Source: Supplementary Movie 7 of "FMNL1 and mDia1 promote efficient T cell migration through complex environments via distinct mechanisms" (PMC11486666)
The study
The authors compare two formins (proteins that build actin filaments), FMNL1 and mDia1, in mouse T cells. They use knockout (KO) cells lacking one or the other and follow their migration in lymph nodes, on flat surfaces and in collagen gels.

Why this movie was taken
It is the drug-treated part of an experiment on formins and the motor protein Myosin-II; a separate movie shows the vehicle (DMSO) control. Activated T cells of three genotypes were labelled with different dyes, mixed in one 1.0 mg/mL collagen gel with the chemokine CXCL10 (100 ng/mL), and treated with 10 µM para-nitro-Blebbistatin, a Myosin-II inhibitor. Red: wild type (WT); green: FMNL1 KO; cyan: mDia1 KO. The colours show genotype only, not a protein. Lines are tracks of each cell's path over the prior 10 min. Single panel, time-lapse confocal, probably a maximum Z-projection; 51 frames about 30 s apart, clock in min:s from 0:00 to 25:03. Scale bar 50 µm.

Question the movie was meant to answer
How do T cells of the three genotypes move in a 3D collagen gel when Myosin-II is inhibited, and do they differ?

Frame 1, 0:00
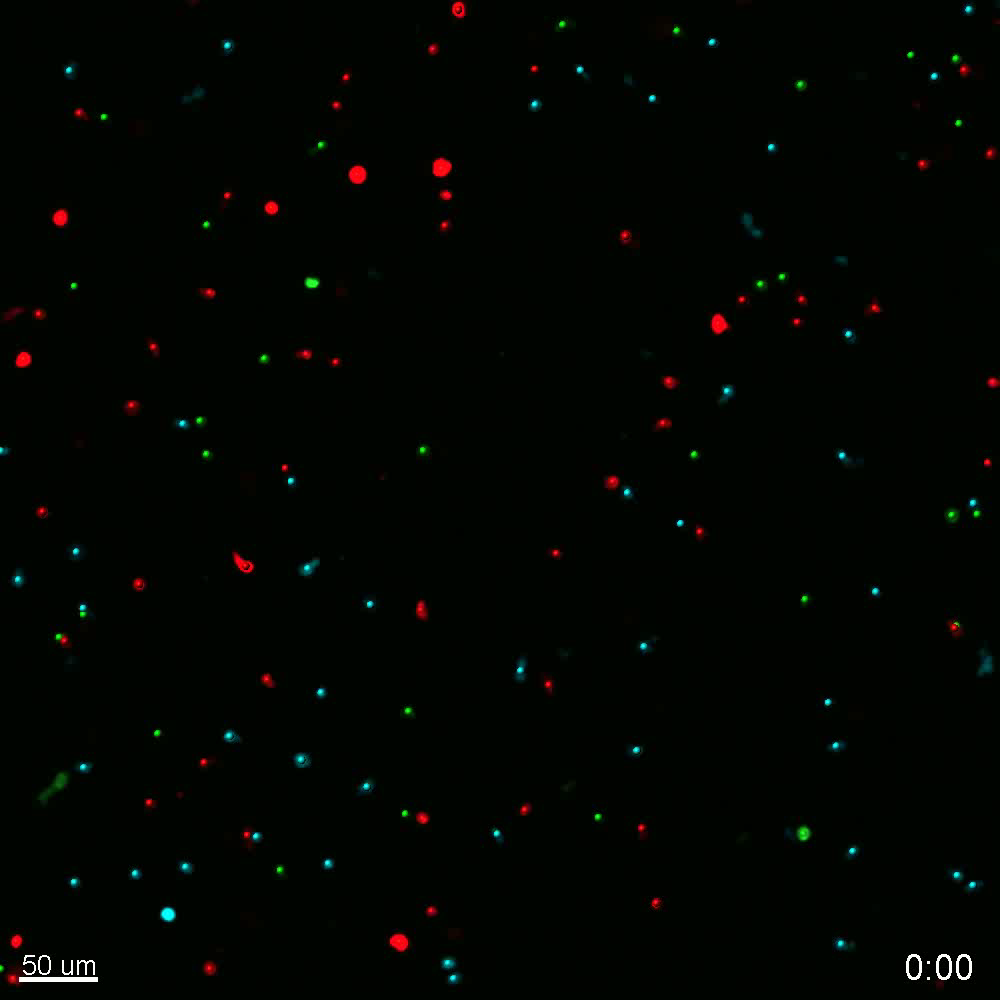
These are activated mouse T cells of three genotypes, wild type, FMNL1 KO and mDia1 KO, sharing one collagen mesh so that all meet the same fibres, CXCL10 and drug. Activated T cells typically sense CXCL10 through CXCR3, and in 3D they crawl in an amoeboid way: actin polymerisation pushes out the front, while Myosin-II contracts the cortex and rear, retracting the uropod and helping squeeze the stiff nucleus through pores. FMNL1 and mDia1 both build unbranched actin filaments, which could push directly or serve as tracks for myosin to pull on. Para-nitro-Blebbistatin holds Myosin-II in a state that binds actin weakly, so this experiment asks how much movement actin assembly supports without contraction, and whether losing either formin then costs more.

At time zero the three populations are intermixed and mostly well separated, so each cell can be followed. Many cell bodies look compact, but a few of each genotype are drawn out, including a wild-type cell with a tapering tail, so some cells still have an elongated shape under the drug. The small bright points are probably tracking marks, not cell bodies. No paths have accumulated, so speed and genotype differences cannot yet be judged.

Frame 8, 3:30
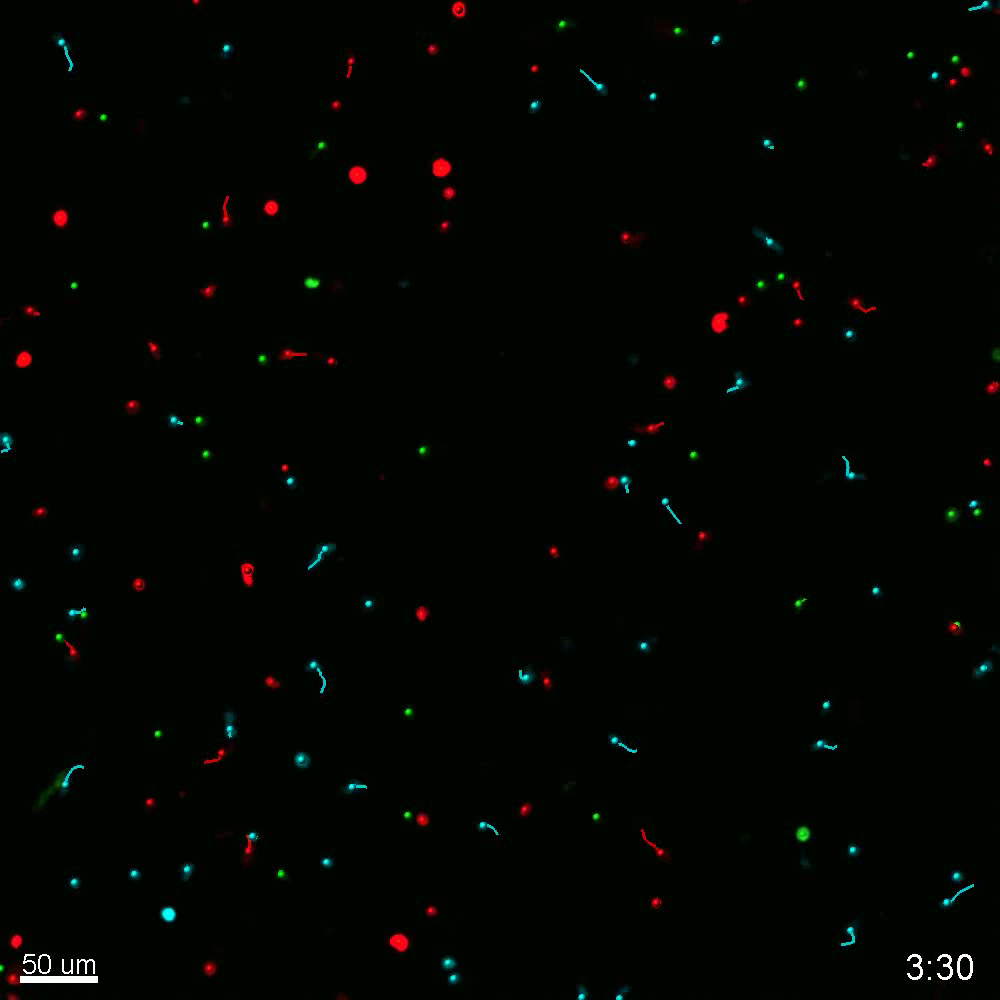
With Myosin-II inhibited, many mDia1 KO cells and some wild-type cells still crawl, while FMNL1 KO cells hardly move. The fastest cells of the first two genotypes cover roughly 15-20 µm in 3.5 minutes, about 5 µm/min, and trails are more common among mDia1 KO cells. Almost every FMNL1 KO cell stays where it was, with only one making a short, clear trail. Paths point in many directions, as expected if CXCL10 stimulates motility without a strong gradient.

Actin assembly probably supplies most of the remaining drive. FMNL1 has been linked in T cells to actin at the rear that helps move the nucleus through tight spaces; its loss may leave little push once contraction is weakened. Poor health of this population, or a defect present without drug, could also explain the stillness, so the DMSO control matters.

The tailed wild-type cell draws in its tail, rounds up, then extends another way with little net travel, so some retraction persists.

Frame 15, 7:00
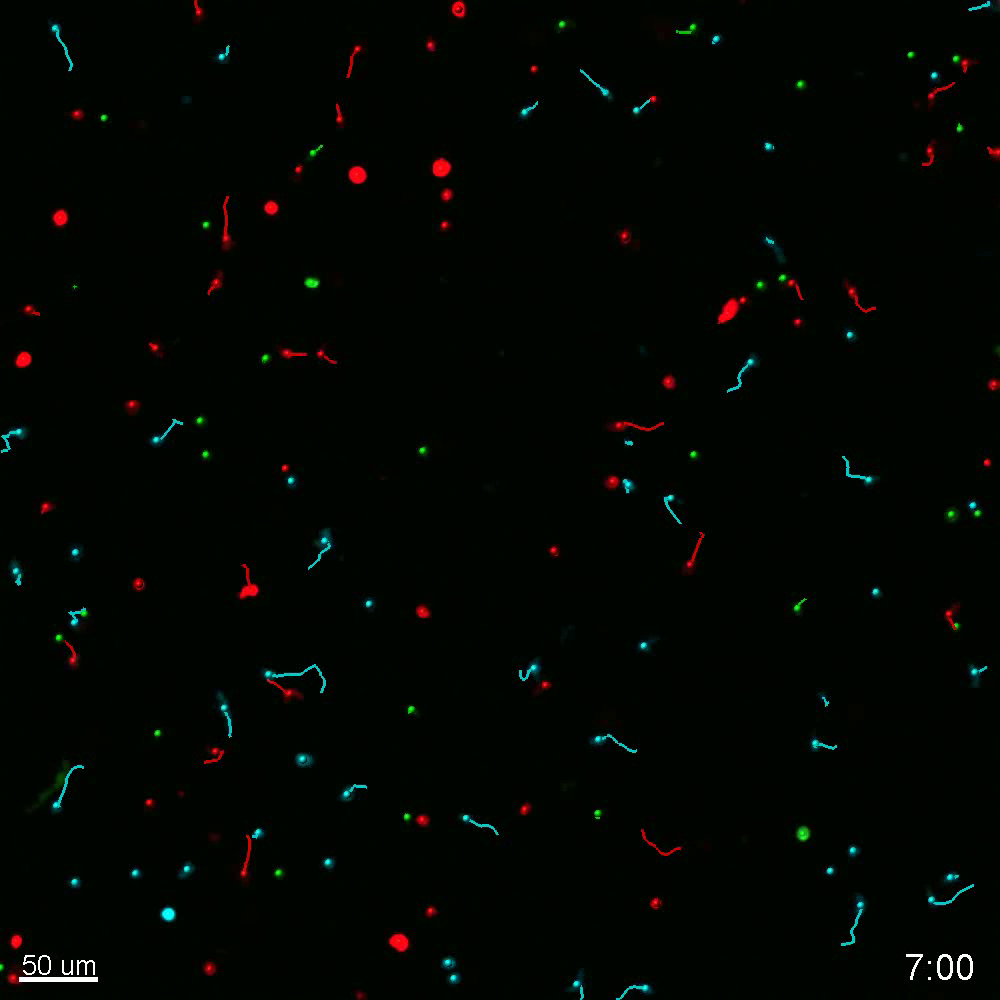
Myosin-II-inhibited wild-type and mDia1 KO cells keep crawling in bursts, and more wild-type cells have now started, narrowing the lead of the mDia1 KO cells seen at 3:30. One wild-type cell shows the sequence well: it first sends a faint process into the gel while its body stays put, then from about 5:00 the body follows roughly 20 µm in 2 minutes. An mDia1 KO cell advances about 30 µm over the interval (about 8 µm/min), while another takes an early step and then stalls. Protrusion without immediate body movement fits actin assembly still pushing the front while bringing the body and nucleus through is the limiting step, though the nucleus is not labelled.

FMNL1 KO cells remain almost all in place. Two more make short moves of about 5-10 µm, each toward a faint process it had already held out for minutes, and the earlier mover has stopped. At least some of these cells are therefore alive and can extend a process, and a body can follow it a short way. That weakens wholesale cell death as the explanation, but a drug-independent defect remains possible.

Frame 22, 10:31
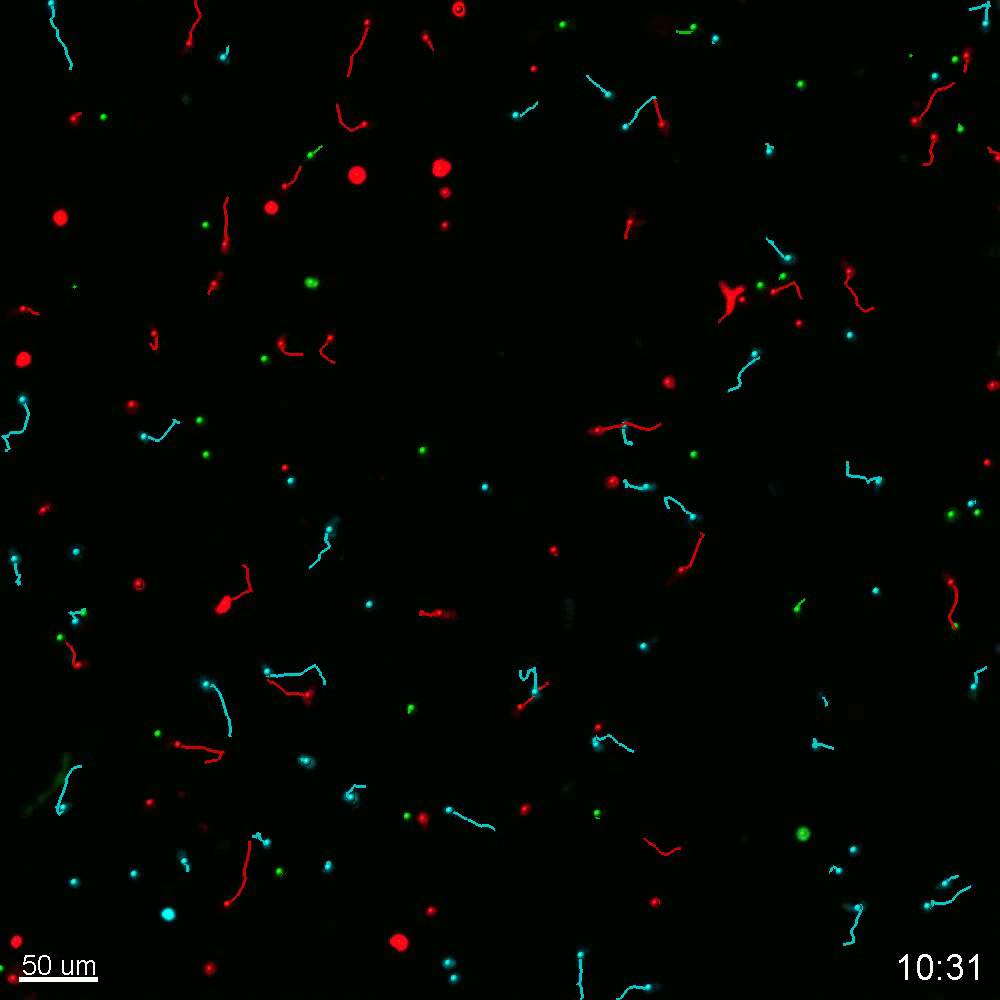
Wild-type and mDia1 KO cells now crawl to a similar extent by eye under Myosin-II inhibition. Several of each cover about 20 µm in 3.5 minutes (5-6 µm/min), often with sharp turns. A wild-type cell that had been round elongates and begins to move. An mDia1 KO cell whose faint process already reached into the gel at 7:00 now has its body where that process pointed, so the process-first sequence is not limited to wild type. mDia1 is therefore not essential for this mode of movement, perhaps because other actin nucleators suffice.

One bright wild-type cell changes from elongated to three-pronged while its body advances only about 7 µm, as if its fronts compete. Weak contractility probably helps such branches persist, though a fibre junction could also split a cell.

FMNL1 KO cells are essentially static, and the brief movers at 7:00 have stopped. One dim, untracked FMNL1 KO body, roughly 30 µm long at the start, has lengthened at both ends to nearly 50 µm without moving on; if it is a T cell, it can still extend. Some round wild-type cells and one bright mDia1 KO cell also never move, so immobility alone does not diagnose FMNL1 loss; its near-uniformity in that genotype is what stands out.

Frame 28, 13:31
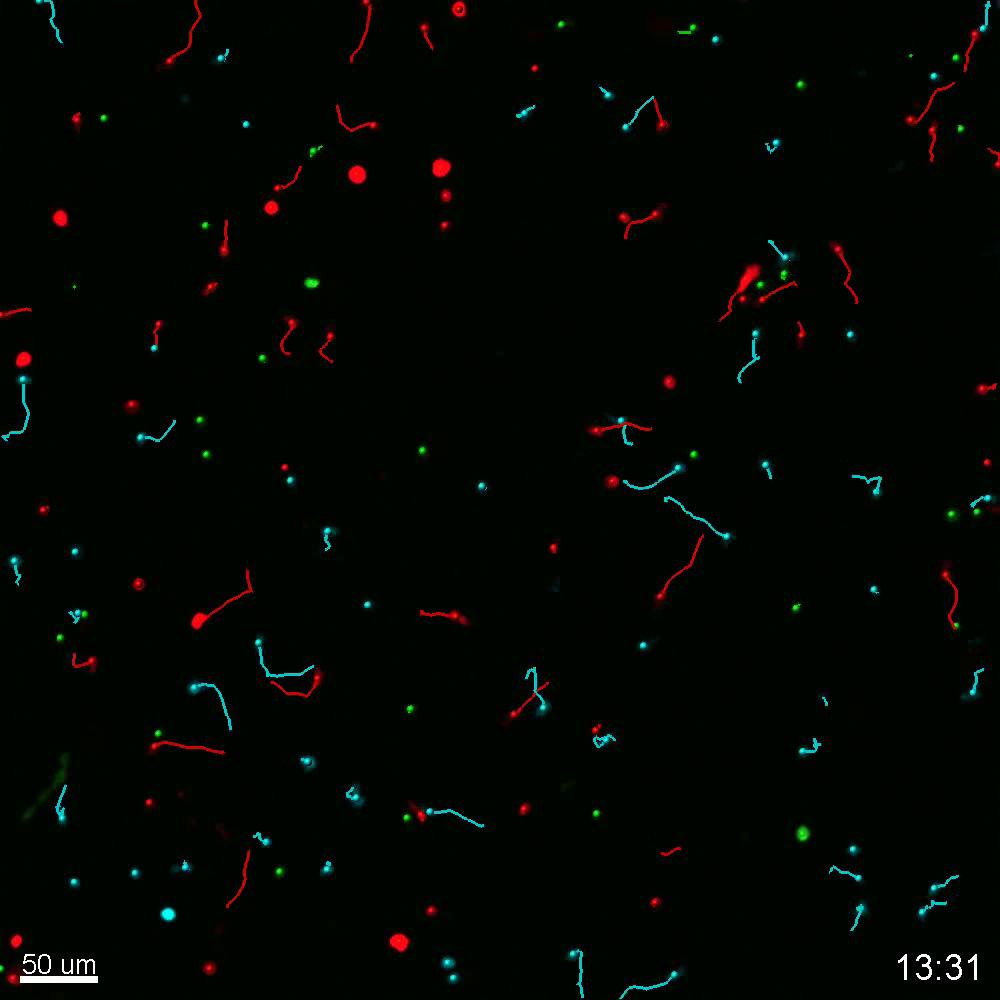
Wild-type and mDia1 KO cells keep migrating with Myosin-II inhibited, and the fastest of each cover about 20-25 µm in 3 minutes (7-8 µm/min). That matches the best earlier runs rather than exceeding them, and is again similar between the two genotypes. Others of both stall after earlier runs, so movement remains intermittent.

The bright three-pronged wild-type cell resolves its competing fronts: between about 11:00 and 12:00 it draws its prongs into one axis, then advances about 10 µm along it by 13:31. Its body travels faster once a single front remains, as expected if the competing fronts had been holding it back. Losing branches can therefore still be withdrawn under the drug, which weakens my suggestion that low contractility keeps them out. Residual myosin activity or local actin disassembly could do this; the dye cannot distinguish them.

FMNL1 KO cells still make no sustained moves. Some of their trails are shortening or vanishing because early steps now fall outside the 10-minute window. An mDia1 KO cell comes into clear view and starts crawling, probably from another depth, so some travel goes unmeasured.

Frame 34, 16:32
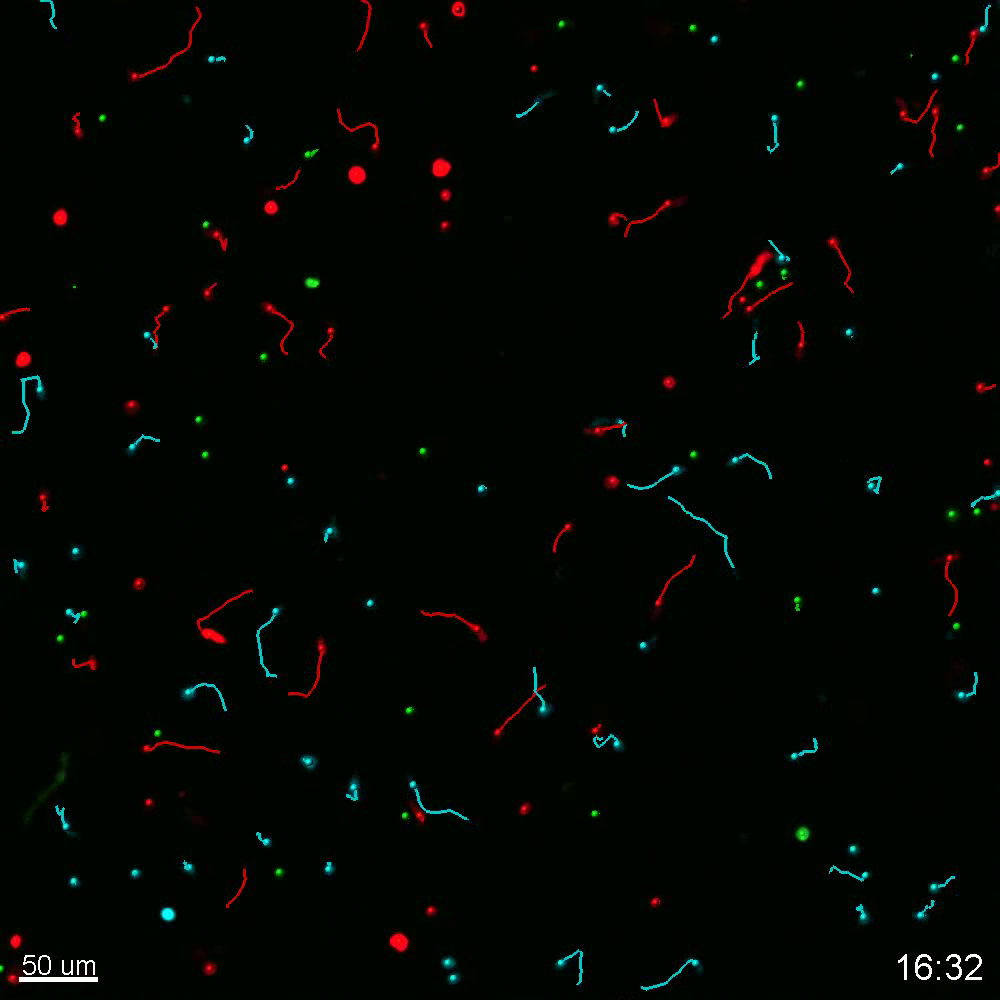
Myosin-II-inhibited wild-type cells can still rebuild their front and change direction. The bright, rounded wild-type cell that had finished a run first bulges at a new side by about 14:30. It then elongates that way and shifts its body roughly 10-15 µm, turning more than 90° from its old path. Local actin assembly probably builds the new front while the old one subsides, so strong myosin contraction seems unnecessary for repolarising here, although residual activity remains possible.

Wild-type and mDia1 KO cells still match by eye, the fastest of both covering about 20-24 µm in 3 minutes. A stationary wild-type cell starts crawling, and an mDia1 KO cell that had wandered on the spot begins a straight run of about 17 µm, so pauses are reversible. The formerly three-pronged wild-type cell keeps its single axis and advances slowly.

FMNL1 KO cells make only shifts of a few micrometres. A few moving cells of the other genotypes fade from view, probably into other depths.

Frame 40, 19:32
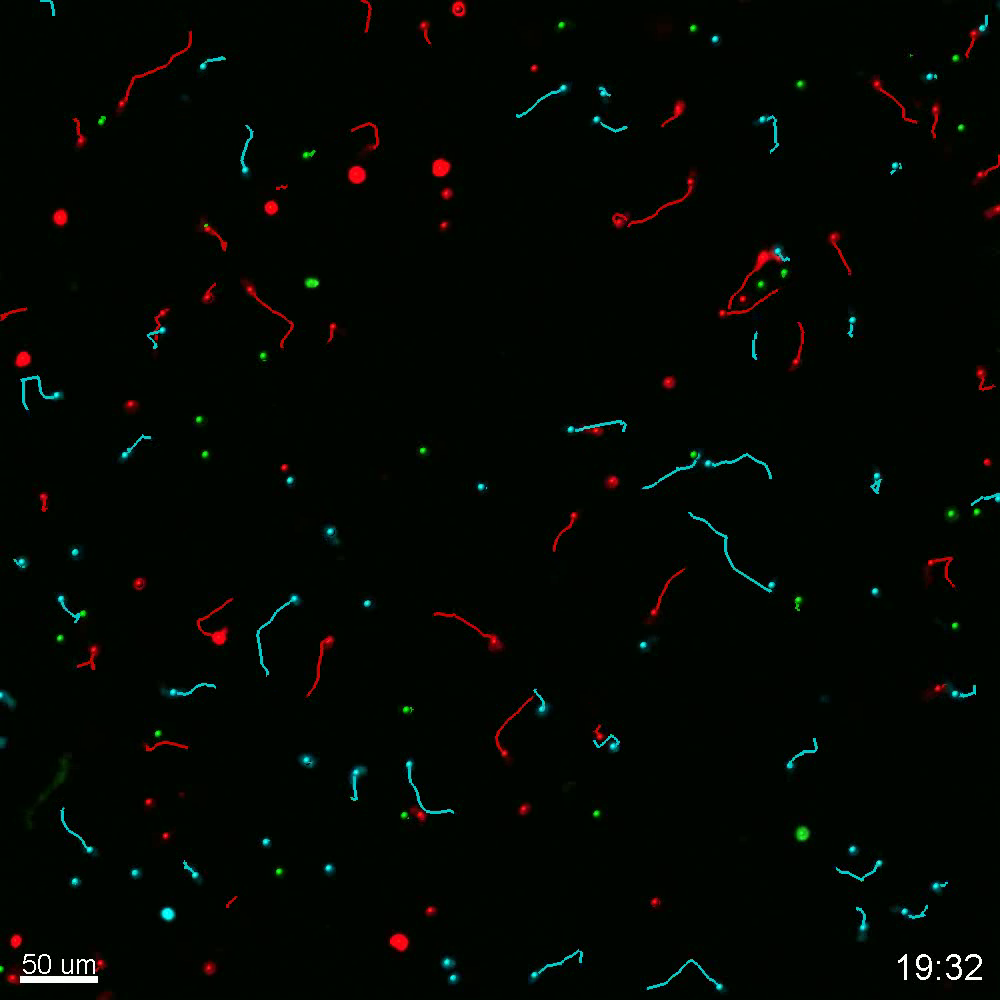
Wild-type and mDia1 KO cells sustain their crawling under Myosin-II inhibition, still matched by eye, with the fastest of each covering about 20-25 µm in 3 minutes. One mDia1 KO cell, which already had a faint process reaching past a wild-type cell, has its tracked centre leap about 30 µm along it near 18:00. That fits the bulk of an elongated cell finally catching up with its front, but the tracker switching from one end to the other could exaggerate the speed.

The wild-type cell that repolarised at 16:32 draws itself short and round by about 18:00 and barely advances, so shortening still works here but does not guarantee travel.

FMNL1 KO cells stay put, even where an mDia1 KO cell and a wild-type cell crawl right up to two of them. If they share the same depth, locally impassable collagen is an unlikely cause, pointing to the cells' own limits, though not specifically to a defect arising under the drug.

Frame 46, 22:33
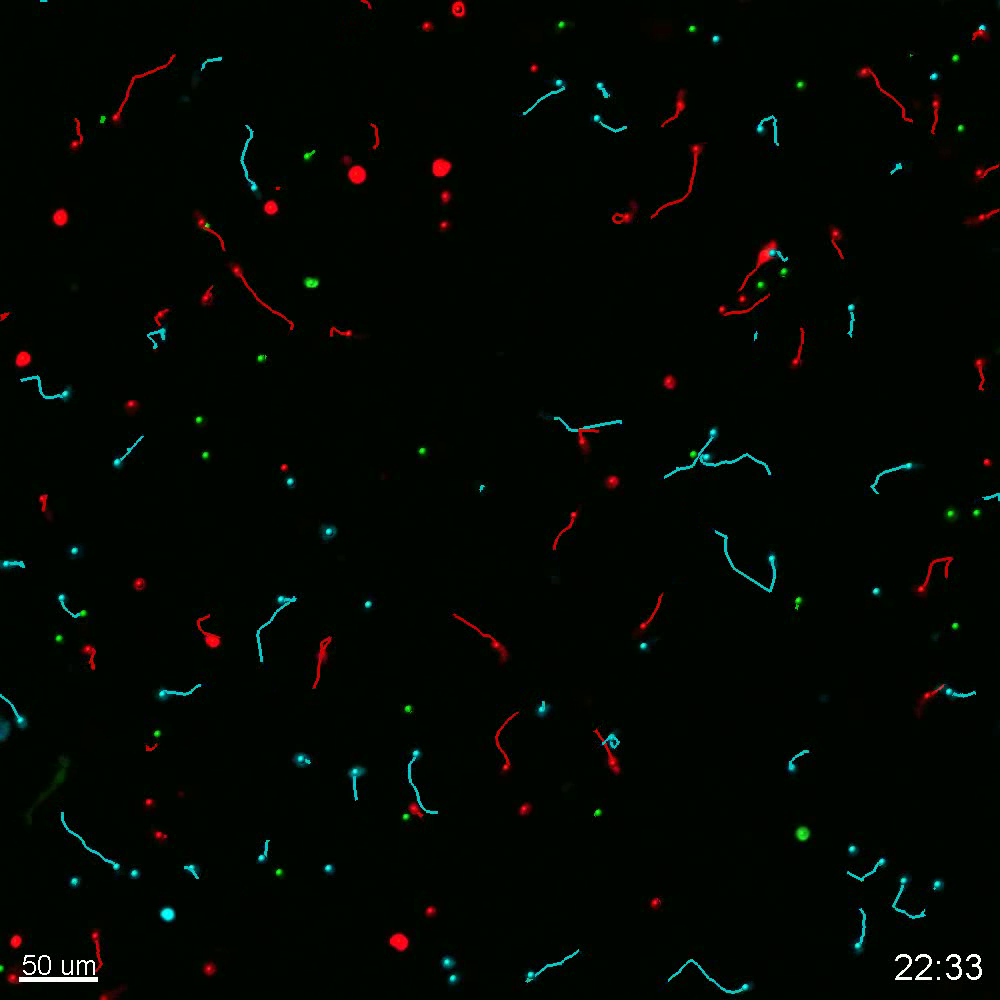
Wild-type and mDia1 KO cells still start, turn and run with Myosin-II inhibited, and the fastest of each again cover about 20 µm in 3 minutes. One mDia1 KO cell that had been jittering on the spot sends a faint process forward, and its body follows steadily for about 20 µm. Another turns by roughly 120° at the end of a long run and advances about 17 µm. Together with the wild-type turn at 16:32, this indicates that repolarisation tolerates both this drug and loss of mDia1, probably because other nucleators, such as Arp2/3, build the new front.

A wild-type cell that had barely moved shifts along the path of an adjacent mDia1 KO cell, then branches off. They may share a fibre or pore, but one pair cannot show it.

FMNL1 KO cells remain nearly fixed. One mDia1 KO cell that had reached a stationary FMNL1 KO cell now crawls past it, about 18 µm further, which strengthens the case against impassable collagen if both lie at the same depth.

